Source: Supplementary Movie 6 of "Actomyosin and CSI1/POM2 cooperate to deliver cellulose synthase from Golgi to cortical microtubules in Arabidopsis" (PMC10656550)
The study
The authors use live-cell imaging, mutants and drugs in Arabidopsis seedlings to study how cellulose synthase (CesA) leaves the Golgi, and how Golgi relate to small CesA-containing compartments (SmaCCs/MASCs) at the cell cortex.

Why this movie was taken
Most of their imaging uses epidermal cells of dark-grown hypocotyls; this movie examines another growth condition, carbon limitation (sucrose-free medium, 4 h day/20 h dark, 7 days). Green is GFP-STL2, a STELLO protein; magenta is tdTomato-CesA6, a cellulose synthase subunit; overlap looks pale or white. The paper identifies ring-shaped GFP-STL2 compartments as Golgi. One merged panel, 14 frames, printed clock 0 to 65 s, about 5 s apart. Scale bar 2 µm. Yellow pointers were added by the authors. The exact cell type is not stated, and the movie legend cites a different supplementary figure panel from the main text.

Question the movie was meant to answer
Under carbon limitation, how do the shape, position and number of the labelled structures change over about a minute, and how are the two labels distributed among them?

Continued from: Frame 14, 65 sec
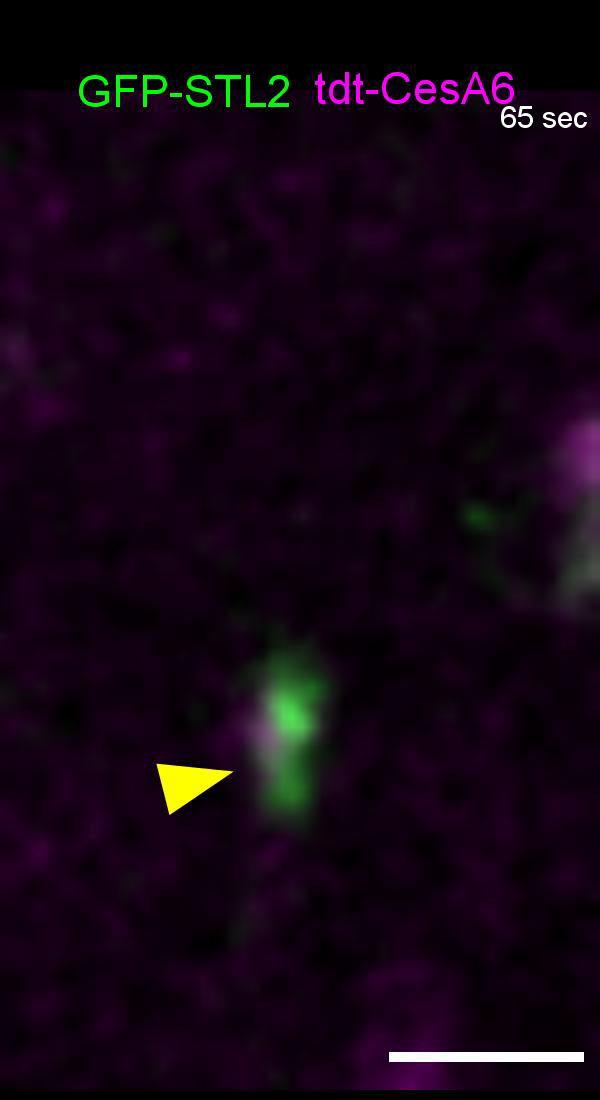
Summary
The plant cell builds cellulose synthase in its Golgi, and here one Golgi body stretches out a membrane tail and apparently leaves a piece of itself behind. From other work, STELLO proteins reside in the stack and help CesA complexes assemble before export [PMC4906169]. From 0 to 15 s the Golgi is a nearly stationary ring about 2 µm across, carrying STL2 and weaker CesA6. It then travels at about 0.3 µm/s, probably moved by myosin on actin, and by 25 s a faint tail already runs back to its resting place. The tail is plain in STL2 at 30 s and strong at 35 s, its tip almost fixed, probably held at the cortex or on the cytoskeleton. At 45 and 50 s the ring has pulled away, but a thin bridge with both labels still joins it to a swelling in the outer tail. At 55 s the membrane is beaded and the bridge no longer detectable. By 60 s the ring has gone from view, and the fragment remains, compacting to 1.9 µm by 65 s. Other labelled bodies come and go within seconds.

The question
The movie answers this partly. Shape and position are clear: ring (0 s), elongated ring with a faint tail (25 s), tailed ring (30 to 40 s), ring bridged to a swelling (45 and 50 s), separated beads (55 s), lone fragment (60 and 65 s). Number is less certain: one body appears to become two, with a third swelling at 55 s, but a very thin tubule could persist and the ring's later identity is inferred across 5 s gaps. Both labels occur in ring, tail and fragment, unevenly. Their apparent overlap at 55 s cannot be used, because both channels there carry the same picture. No persistent CesA6-only compartment emerges; the fragment, with both proteins, is a candidate SmaCC/MASC derived directly from the Golgi. The authors' Supplementary Movies 2 and 5 show similar tail stretching elsewhere, including petiole cells, so the process need not be special to carbon limitation. One Golgi without a sucrose-fed control cannot show whether scarcity makes it more frequent.

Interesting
First, the tail's outer end barely moves while the Golgi leaves, suggesting a local anchor. I am moderately confident. In Supplementary Movie 7, which labels both filament systems, the authors report the tail end anchored at microtubules while the Golgi moves along actin. The same markers under carbon limitation, with microtubule depolymerisation or myosin inhibition, would test what holds and what pulls here.

Second, the drawn-out membrane beads at 55 s, and the fragment loses its Golgi-facing tip between 60 and 65 s, as if a tether broke and recoiled. Confidence is low to moderate, because tilt or defocus could mimic both. Fast volumetric imaging, laser cutting of a tail, and photobleaching the fragment to see whether the ring resupplies it would test tension and continuity.

Third, CesA6 reaches about a micrometre beyond the STL2-rich tail at 40 and 45 s and stays offset on one flank of the fragment at 60 and 65 s, hinting at membrane domains. Confidence is low, since CesA6 is weak and the flank offset is only about 0.15 µm. In Supplementary Movie 3 the cis-Golgi marker SYP32 stays out of STL2-labelled tails, so the tail probably draws on later cisternae. Simultaneous two-colour super-resolution imaging with cis, trans and TGN markers would test this.

